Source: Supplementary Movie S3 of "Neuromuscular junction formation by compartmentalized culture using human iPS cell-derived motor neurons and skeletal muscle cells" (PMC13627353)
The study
The authors differentiate motor neurons and skeletal muscle cells (by doxycycline-induced MYOD1) from the human iPS cell line 454E2. In a Campenot chamber, motor neuron cell bodies sit in a central slit and muscle cells in separate compartments; axons can grow along scratched channels under a grease barrier that keeps the media apart.

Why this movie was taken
It belongs to the functional test of the cultures. Muscle cells are loaded with Fluo-4 AM (green, brighter when intracellular calcium rises) and filmed by time-lapse fluorescence microscopy. In the described schedule, 50 mM KCl is added to the slit at 30 s and directly to the muscle cells at 150 s, the latter to check viability. Cultures without neurons were also filmed as a control; the available text does not say clearly which condition this movie shows. Single small field; frame interval and scale are not stated, and no clock is printed.

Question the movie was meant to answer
Does the calcium signal in the muscle cells change during the recording, and if so when and in which cells?

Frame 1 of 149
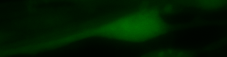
A skeletal muscle cell made from human iPS cells by MYOD1 is sitting at what looks like rest, with Fluo-4 reporting low, even calcium. It has a thick body that narrows into a long process, the spindle form of a myocyte or young myotube, and the signal is dim and smooth through the body, with no strong focus or wave front. A single frame cannot give absolute calcium, because the thicker body holds more dye and looks brighter than the process anyway. Parts of neighbouring cells are fainter, and one beside it has a grainy signal, possibly dye trapped in organelles.

In muscle generally, pumps keep cytosolic calcium near 100 nM by filling the sarcoplasmic reticulum and exporting the rest. Acetylcholine from a motor axon opens receptors that depolarize the membrane; voltage-sensing Cav1.1 then triggers release through RyR1. KCl in the slit should depolarize the neurons, so a muscle response would suggest transmission, provided the grease barrier holds. KCl on the muscle bypasses the synapse and tests whether the cell itself can still respond. No axon can be identified here and the condition is unknown. The file is about 30 frames shorter than companion movies that seem to run for 180 s at one frame per second, so it may begin just after the slit KCl; this frame is a reference level, not a proven pre-stimulus baseline.

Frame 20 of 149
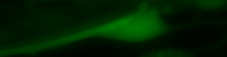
Calcium is rising most in one slender strand of muscle, while the broad body and one cell at the edge of the field drift up more slowly. Fluo-4 in the strand gains about 40% from frame 1 to frame 20, first slowly and more steeply from about frame 17, along the long process and its continuation along one edge of the body, up to a small knob. The broad body and the edge cell gain nearly 20%, whereas the grainy neighbour and the sheet beside the process hardly change, which argues against a general change in illumination. The strand keeps its width as its total signal grows, so sharper focus alone cannot explain the gain.

The strand's boundary across the body suggests a thin cell lying over a wider one, so my earlier reading of one spindle-shaped cell may be wrong; a calcium-rich region within one cell is also possible.

No wave front is visible. A gradual rise could reflect sustained depolarization, calcium entry or slow store release, but these frames cannot separate them. Without a clock, I cannot tie it to KCl or nerve input; spontaneous activity remains possible.

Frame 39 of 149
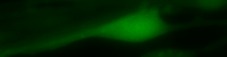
The slender strand completes a calcium transient, while the broad body keeps a slower rise of its own. Fluo-4 in the strand rises almost together along its whole length and knob, reaches half its peak at frames 21 to 23, peaks around frames 25 to 28 and is mostly spent by frame 36, so by frame 39 its boundary across the body is nearly lost. The body has been brightening since the start and gains faster after about frame 35, apart from a small step at frame 37 that every cell shares and that probably comes from the lamp. The grainy neighbour stays about the same.

These different time courses favour two overlapping cells with separate calcium pools, although delayed spread within one cell is not excluded. The body brightens throughout, without a front entering from the strand. The strand's total signal falls by more than its slight widening could explain, so blur alone does not account for the loss.

The strand's fall probably reflects reuptake by SERCA and export across the membrane. The body's rise could be independent, spontaneous activity or follow a signal from its neighbour. Simultaneous, sustained depolarization by KCl would more readily produce overlapping rises, but cells can respond with different delays, so nerve input remains undetermined.

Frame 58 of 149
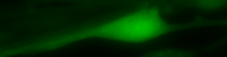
The broad-bodied muscle cell keeps gaining calcium, and its rise steepens instead of turning over as the strand's transient did. Fluo-4 climbs moderately until about frame 49, then faster through frame 58, the brightest yet; about 4% of the jump at frame 56 is shared by every cell and probably comes from the lamp. The thin extension leaving the body opposite the process emerges in parallel, nearly doubling its contrast over the gap beside it, so it is probably part of this cell and shares its calcium rise. The strand shows no second transient, the grainy neighbour stays nearly unchanged, and one cell at the edge of the field creeps up only slightly, so this is mainly a response of one cell, not a field-wide one.

Within the body the gain is largest in the thickest part and weaker toward the tapering process. Depth of dye explains some of this; calcium around or inside the nucleus may add to it, but no nuclear edge is resolved. No front crosses the cell, and its outline barely moves, so there is no visible contraction.

Calcium entry or store release must now be outpacing SERCA and membrane export. A brief action-potential twitch transient would normally be over in well under a second, so this profile probably reflects sustained entry or slow release, though the unknown frame interval limits that argument. Whether KCl or nerve input drives it remains open.

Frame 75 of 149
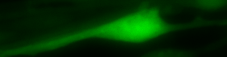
Calcium now rises in the broad body, its opposite extension and the long tapering process together, and the slender strand probably fires a second transient over the body's slower climb. Fluo-4 in the body gains little until about frame 64, then climbs faster to its brightest level yet at frame 75. The extension brightens in the same proportion, about a quarter. The process brightens from about frame 62 along its length, without a visible front moving out from the body. Its far end and the knob, the two ends of the strand, crest at about frames 69 to 73 while the body is still climbing. The process's total signal rises by more than 40%, so a focus shift cannot explain it. Most neighbouring cells barely change; one cell at the edge gains about 15%.

The strand and knob brighten together and turn over before the body, as they did the first time, so the case for two overlapping cells is stronger. The process probably holds both the strand and the body cell's own tapering end.

The body's slow gains followed by faster climbs suggest repeated release or entry before SERCA and membrane export can restore baseline. That could come from repeated nerve input, spontaneous firing or sustained depolarization. No contraction is evident, and the trigger remains unidentified.

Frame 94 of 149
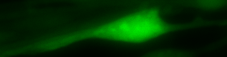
The broad muscle body now crests in a broad calcium maximum while the slender strand's second transient decays. Fluo-4 in the body rises until about frame 83 and then slips only about 4% by frame 94, so entry or release is probably close to balanced by SERCA and membrane export; dye saturation could also flatten the curve. The process loses signal steadily from about frame 75 to 85, most toward its far end, and the knob fades too, while most neighbouring cells barely change. As the narrow strand fades, a wider process is left behind that stays brighter than at the start, as expected if the body cell's own tapering end lies under the strand.

A compact patch and small puncta emerge in the body, toward the process, from about frame 76 and persist. They do not spread as a wave, and could be dye in organelles, perinuclear calcium or a local release region. They lie where the strand crossed the body, so its fading may simply have unmasked them.

The body's edge stays equally sharp and the process loses total signal as well as peak brightness, so a focus change is unlikely to be the main cause, although slow focus drift cannot be excluded. The body's sustained elevation is firm, but its trigger remains unknown, and the cell shows no clear shortening.

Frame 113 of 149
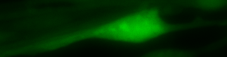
The broad muscle body has left its plateau and is slowly clearing calcium, so removal probably now exceeds entry and release. Fluo-4 falls gradually across the body from frame 94 to 113, with no retreating front, and remains well above its level at the start of the movie. The outline and the internal detail stay about as sharp, so this decline is harder to blame on focus than the earlier changes. Neighbouring cells change little, although bleaching would be harder to see in such dim cells and could contribute here.

The compact patch fades less than the cytoplasm around it and so stands out more. That fits dye held in an organelle or a perinuclear pool better than a release site feeding the whole body, but does not settle it.

SERCA refilling the sarcoplasmic reticulum, with export across the membrane, would produce such a decline if the drive weakened or Cav1.1 and RyR1 inactivated. The slow pace suggests that some entry or leak persists. No new rise marks a second stimulus, and the cell neither relaxes nor shortens visibly.

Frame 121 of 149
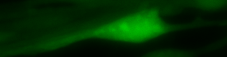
The broad muscle body continues its slow calcium decline, but in the last frame the neighbouring cells begin a faint rise together. Fluo-4 falls evenly across the body, about 6% from frame 113 to 121, with no retreating front, so clearance still slightly outpaces entry and release. The tapering process stays almost level.

Between frames 120 and 121 the sheet beside the process gains more than a tenth, the oval cell by the body's blunt end about a fifth, and the edge cells about 5%. The body loses 1% over the same step, so a brighter lamp is not the cause. One faint frame cannot show more, but so shared an onset would fit a common stimulus reaching these cells and not the body's private activity.

The compact patch holds its place and shape without feeding a wave, which still fits organelle-held dye or a perinuclear pool. A body this far above its starting level, losing calcium this gradually, probably still has some sustained entry or leak working against SERCA and membrane export; bleaching could account for some of so small a loss.

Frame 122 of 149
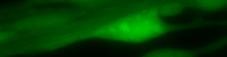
The neighbouring muscle cells raise their calcium steeply together, the first clearly field-wide response in this movie. Within one frame Fluo-4 doubles in the broad sheet alongside the tapering process and in the oval cell beside the body's blunt end, and it jumps by half or more in the cells at the field's edges. The strand's knob and the process brighten as well. The broad body gains only about 7%, and the cell-free gaps stay dark, which argues against brighter illumination or fluorescent medium; outlines hold, so a focus shift is also unlikely to explain it.

So abrupt and shared an onset suggests a common stimulus, probably KCl reaching the muscle directly, though no clock confirms it. Depolarization would open calcium channels and, where coupling is mature, trigger RyR1 release through Cav1.1; in other human iPS-derived muscle cells, 50 mM potassium releases calcium even without external calcium [PMC5756430]. These dim neighbours were therefore loaded and responsive. The body's small gain could reflect inactivated channels or partly emptied stores, and some of it may be light from neighbours. Dye saturation is less likely, because the body was clearly brighter than this at its earlier maximum. Its much slower earlier rise was probably driven differently, but this does not show nerve input.

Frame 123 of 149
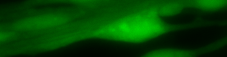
The neighbouring muscle cells keep gaining calcium, so their shared response is a rise still in progress, not a one-frame flash. Fluo-4 climbs by about a third in the cells at the field's edges and by about a quarter in an elongated profile within the broad sheet, which now stands out from the dimmer cytoplasm around it; the oval cell beside the body gains somewhat less. The broad body adds about 4% and the cell-free gaps stay dark, which again argues against brighter illumination.

The elongated profile is a smooth ellipse in a sheet streaked along its length, so it may be a nucleus inside a broad myotube and not a separate cell. In heart muscle cells, nuclear calcium follows cytoplasmic calcium and decays more slowly, and Fluo-4 binds calcium more readily in the nucleus [PMC6373492]. It brightens along its length with no travelling front, as expected if the membrane is depolarized everywhere at once, though a wave faster than the frame interval would be missed. Unequal gains suggest that cells differ in dye load, channel number or store content.

Continued entry or store release beyond SERCA's capacity fits direct KCl, still unconfirmed. No cell visibly shortens.

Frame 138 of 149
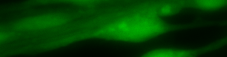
Most of the muscle cells are now clearing calcium, so the shared response is turning over. Fluo-4 in the broad body reaches a small second maximum near frame 125, then falls about 20%, evenly and faster than before the field-wide rise. The edge cell beyond the oval cell peaks slightly later and loses about as much, while the elongated profile and surrounding sheet fade somewhat less. By contrast, the cell below the gap keeps rising until about frame 136 and is still at its peak at frame 138, which argues against uniform bleaching or dimming illumination as the whole explanation.

If KCl is still present, decline during depolarization would fit inactivation of Cav1.1 and RyR1 release, letting SERCA and membrane export catch up; partly emptied stores or dye loss could also contribute. Other human iPS-derived muscle cells also let calcium fall while 50 mM potassium is kept on them [PMC5756430]. The cell that keeps rising may have stronger entry or weaker clearance.

In the oval cell, a compact bright patch stands out again by frame 125, at the place where a faint one lay from the first frame, and persists as the rest dims. That fits a lasting perinuclear or organelle pool better than new rounding of the cell. The broad body does not visibly shorten.

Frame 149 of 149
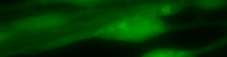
The muscle cells keep clearing calcium at different rates, and the recording ends before the field-wide response has resolved. Fluo-4 falls most in the cell at the edge beyond the oval cell, steadily and by about 40% from frame 138 to 149, and more slowly in the broad body, which still ends about half again as bright as at the start. The elongated profile dims slightly, and the cell below the gap loses only about 5%, so uniform bleaching cannot explain the differences. Each cell probably has its own balance of entry, Cav1.1 and RyR1 inactivation, SERCA uptake and export. The compact patches in the body and oval cell persist, more like a retained pool than a brief release.

Timing against KCl stays uncertain. Companion movies that seem to run at one frame per second also end about 27 frames after their field-wide rise. If this one has the same pace, it probably starts at about 31 s, and both the strand's transient and the body's rise follow the slit KCl. If its frames instead span 0 to 180 s evenly, slit KCl falls near frame 25, after both had begun. Companion movies show slow rises beginning before the disturbance that marks slit KCl, so spontaneous activity is a real alternative. Nerve input would need a neuron-free or receptor-block control.

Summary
Muscle calcium reflects a balance between entry and store release, through Cav1.1 and RyR1 in mature fibres, and removal by SERCA and membrane export. Here, Fluo-4 reported two transients in a slender strand lying over a broad-bodied cell, peaking near frames 26 and 72. The broad body rose slowly from the first frames, faster after about frame 35, together with its thin opposite extension. It reached about 2.5 times its starting brightness near frame 83 and fell slowly to frame 121. One cell at the field's edge drifted up by about half, while the other neighbours barely changed.

A faint rise at frame 121 became steep at frame 122, when the neighbours brightened together; most peaked near frames 125 to 127. The body gained only about 16%. This probably marks KCl reaching the muscle and depolarizing many cells at once. The body then fell faster, but ended still about 50% above its starting brightness. Other cells recovered unequally, and the cell below the gap stayed bright. Channel inactivation with continued clearance could explain the falls, but neither process was measured. No cell clearly shortened.

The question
Yes, calcium changes, but the movie answers only partly because it has no clock. The strand shows two transients, the broad body one slow rise and fall, and the neighbours first respond together at frames 121 to 122; dark cell-free gaps argue against brighter illumination.

Companion movies suggest that the file runs at about one frame per second from about 31 s, just after the slit KCl, which would leave no pre-stimulus baseline. If it instead spans 0 to 180 s evenly, slit KCl falls near frame 25, after the early rises had begun. The late response supports viable, loaded muscle. The earlier one does not prove nerve transmission. Movie S4, whose small brightness steps coincide with those here and which is probably cropped from the same recording, shows a cell nearly flat until frame 121. Other companion movies contain slow rises that begin before the slit disturbance. Spontaneous activity or KCl leakage therefore remains possible, and the culture condition is unknown.

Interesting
1. The broad body rose slowly, largely alone, then responded weakly at frame 122. It might be innervated, spontaneously active or less able to clear calcium. Simple dye saturation is unlikely to hide a late rise, since the body had been brighter before; spent stores or inactivated channels fit better. The pattern is fairly certain, its cause is not. Curare or α-bungarotoxin, neuron-free cultures and a ratiometric or lower-affinity dye would test this.

2. Calcium rose without visible shortening. In other human iPS-derived muscle cells, 50 mM potassium raised calcium at 5 days of differentiation without contraction, but made nearly all mature cells contract [PMC5756430]. Immature sarcomeres could therefore explain this, or adhesion may resist small movements. I am moderately sure of the observation in this small field. Phase-contrast imaging with traction measurements, then α-actinin staining, would separate these.

3. Compact patches persist in the body and oval cell, the latter from the first frame, and the elongated bright profile within the sheet is probably a nucleus. Nuclear or perinuclear calcium might influence gene expression, but organelle-trapped dye is equally plausible for the patches. Confidence is low; Hoechst, an organelle dye and nucleus-targeted GCaMP imaged confocally would decide.

